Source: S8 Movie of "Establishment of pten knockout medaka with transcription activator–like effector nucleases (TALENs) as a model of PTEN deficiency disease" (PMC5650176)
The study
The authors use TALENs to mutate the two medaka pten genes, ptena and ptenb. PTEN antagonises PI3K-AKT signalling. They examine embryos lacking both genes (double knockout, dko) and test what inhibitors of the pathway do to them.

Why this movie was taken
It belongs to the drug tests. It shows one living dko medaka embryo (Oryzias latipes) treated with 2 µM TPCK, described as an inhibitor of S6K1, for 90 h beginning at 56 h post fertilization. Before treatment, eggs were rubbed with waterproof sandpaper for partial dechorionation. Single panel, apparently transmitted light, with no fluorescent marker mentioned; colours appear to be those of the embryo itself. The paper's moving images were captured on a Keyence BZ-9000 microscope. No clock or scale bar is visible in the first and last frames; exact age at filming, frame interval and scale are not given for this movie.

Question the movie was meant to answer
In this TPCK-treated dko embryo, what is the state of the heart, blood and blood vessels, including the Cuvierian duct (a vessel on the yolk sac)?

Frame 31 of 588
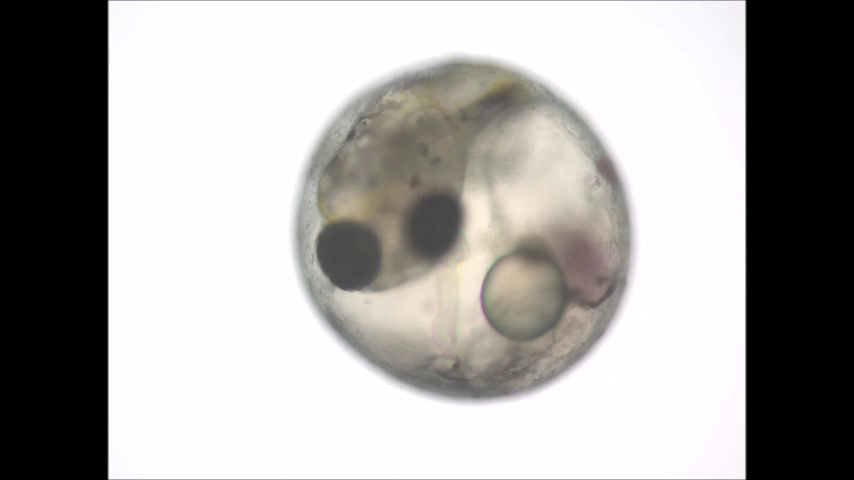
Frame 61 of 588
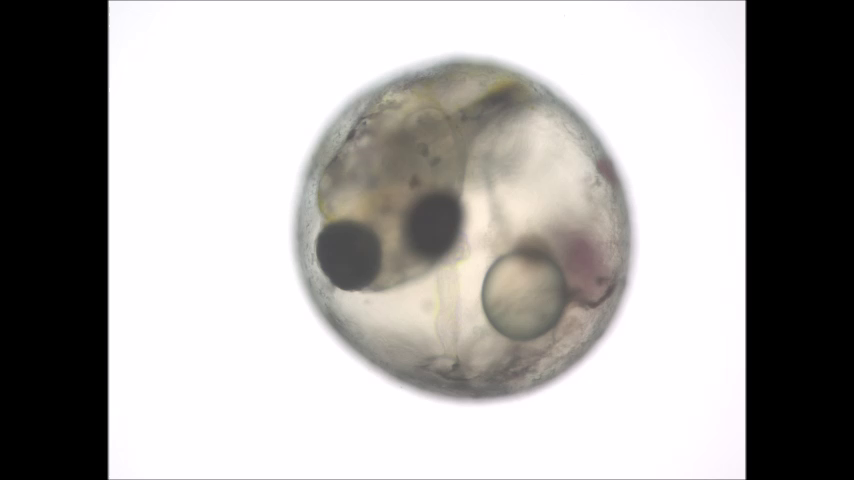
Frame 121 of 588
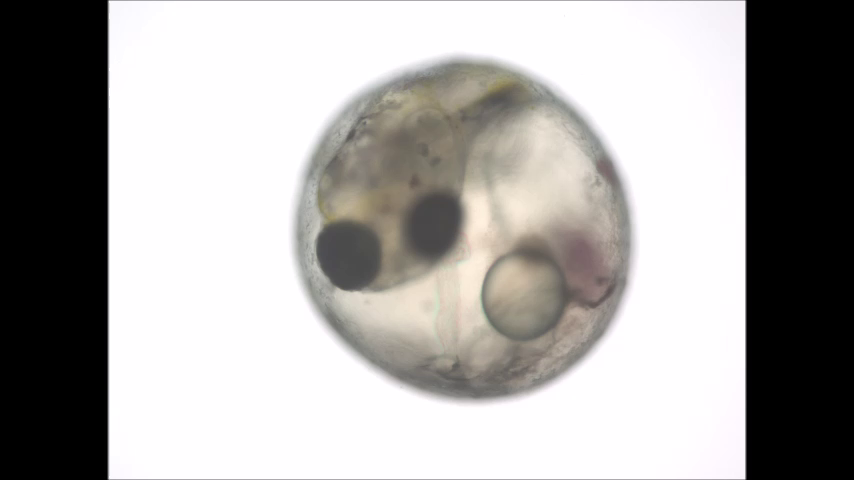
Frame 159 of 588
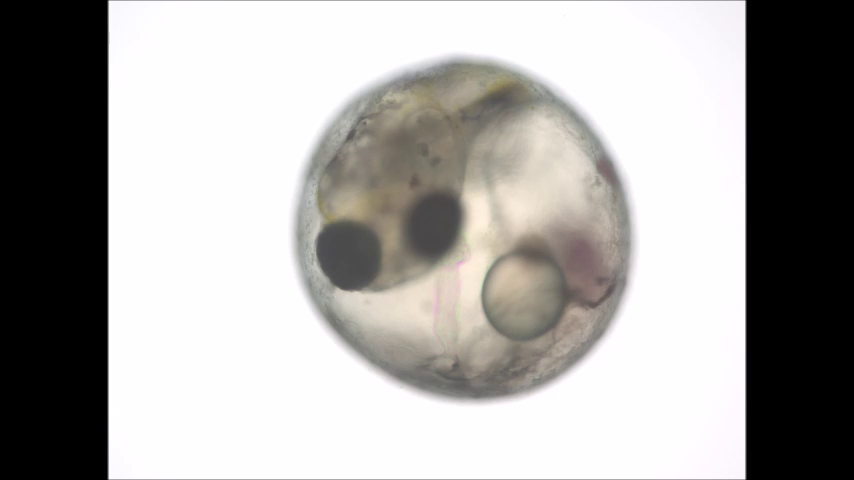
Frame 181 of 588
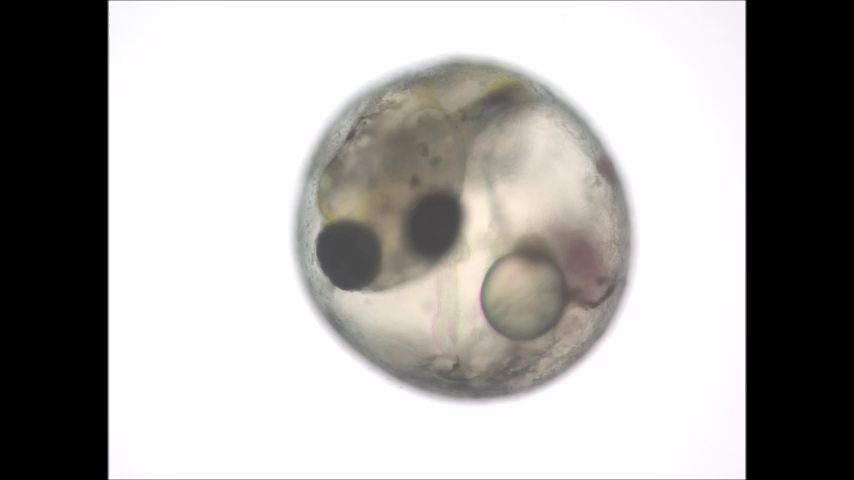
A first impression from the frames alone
The exposure order may reveal the true direction of the contraction wave. Seen: the outward wall position passes through the three exposures in a fixed order. Within each sampled cycle the head-side part changes before the yolk end (head side about 159, 327 and 467; yolk end about 180-197, 360 and 491-507). At 241 the fold under the head already carries the next exposure's offset while the tube still carries the earlier one. Inference: the exposures form a clock inside each picture. If they were taken in the order red, green, blue and the beat is close to one per picture, the drift runs backward in time. The apparent head-to-yolk sequence would then really run yolk-to-head, the normal direction. The opposite order would imply a reversed wave. The notes treated direction as undecidable, but it may be recoverable from the existing file.

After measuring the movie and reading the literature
Colour fringes time-stamp a heartbeat, but direction stays ambiguous
In this movie of one fish embryo, red, green and blue were recorded one after another, so colour fringes on the beating heart tube order the exposures and show its two ends moving about an eighth of a beat apart, but the beat is sampled too slowly to tell which end really leads.

Direction first: it is not settled. The tests that would settle it (true exposure interval, temperature, high-speed video) cannot be run on this file, and no other movie opened gave a direction standard (S1 timing irregular; no chamber order in S9 or S3).

The embryo's heart is a thin tube stretched from under the head to the yolk margin, and its walls carry coloured fringes. The fringes record time. The 588 frames hold about 72 distinct pictures, and in each mainly one colour is new: green, red, blue, green. The same cycle runs in 4 of 5 other movies opened, S3, S4, S6 and S9; S1 does not fit. In S6 the hatched larva's jumps reach the three colours in different pictures. So each picture stacks the last three single-colour exposures, and the beat is sampled once per picture.

The observation holds in this one embryo. Wall, fold and droplet follow a slow cycle of about 19 pictures, with colours offset by about a third of it. Exposures placed in order give one dominant line at 0.386 cycles per exposure, absent from a static control. The wall near the yolk lags the upper wall by 0.134 cycle (0.117-0.165). The change is a step rather than a smooth slope, and a second method is not monotone, with a poor fit in the lowest band. The lag is seen; conduction as its cause is untested.

The interpretation is half right. The exposures are a clock, but not red-green-blue inside one picture, and the beat is not near one per picture. Fit quality cannot choose the order, since the opposite cycle fits about as well; only refresh timing does. Even with the order known, even sampling leaves 0.386 or 0.614 beats per exposure, with opposite wave directions.

Outside knowledge leans one way. If the file plays in real time at 30 frames/s, which is assumed, these are about 85 and 136 beats/min. Medaka rates of 116 at 26 C and 163-175 at 28 C favour the faster, which gives the normal yolk-to-head order, about 0.65. A reversed wave at the slower rate, about 0.2, is not excluded.

The passages read in the paper say only that this heart did begin to beat, and its one TPCK figure, S6, shows nothing about the heart. Using colours as time samples of a beating heart is known (PMC7720908). What remains is a caution: apparent wave direction in this movie should not be read as real.

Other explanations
1. True rate 0.386/exposure (about 85/min), head end really leads by ~94 ms, a reversed wave: about 0.2. For: no folding needed; bradycardia plausible in a failing heart. Against: low against published rates at 26-28 C. 2. No travelling wave; the lag comes from wall shape, projection or passive drag: about 0.15. For: the phase changes in a step near y96-102 and is not monotone in the second method. Against: bootstrap interval excludes zero. 3. First reader's clock (R, G, B within each picture, about one beat per picture): rejected; one channel at a time is refreshed and the cyclic order is R, B, G. 4. Codec artefact: rejected as source of the fringes, though chroma leakage blurs the R and B refresh measurements. 5. Unequal exposure spacing: not excluded; it could bias channel offsets (G-R is 0.04 off a third) and cannot be calibrated here.

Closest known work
Nearest, opened in passages: PMC7720908, colour-modulated illumination used on purpose to reduce temporal aliasing, including the beating zebrafish heart, with the warning that strobed motion may not be the true sequence. Same: colours as time samples, aliased heart motion. Different: designed, not accidental, and no medaka wave direction. Opened in passages: PMC3936829, medaka heart rates and back-and-forth blood flow with high-speed imaging; PMC7005164, medaka rates, 13 Hz sampling judged sufficient. Seen only as search openings: PMC10857589, temporal super-resolution with multi-channel light; PMC8200250, time-division colour through a tunable filter causes motion artefacts. What is left as new: only that these particular public movies carry one exposure per picture in the order R, B, G, and that one embryo's beat folds to 0.386/0.614 per exposure.

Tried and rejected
Cross-colour registration in S6, S1, S9 to time channels: noisy, discarded (a check failed on an argument); replaced by within-channel tracking and refresh timing. S9 refresh test in a check spoiled by integer wraparound, redone in a check. S1 wild type as direction standard: irregular timing. S9 and S3 hearts as direction standards: no clear chamber order. S4: no heart line. Choosing exposure order by fit quality: failed, opposite cyclic order fits about as well. First wave bootstrap: meaningless, replaced. Waveform asymmetry: inward and outward peak speeds similar, no arrow of time. 0.4-s figure snapshots as clock: looked at, not matched to any movie.

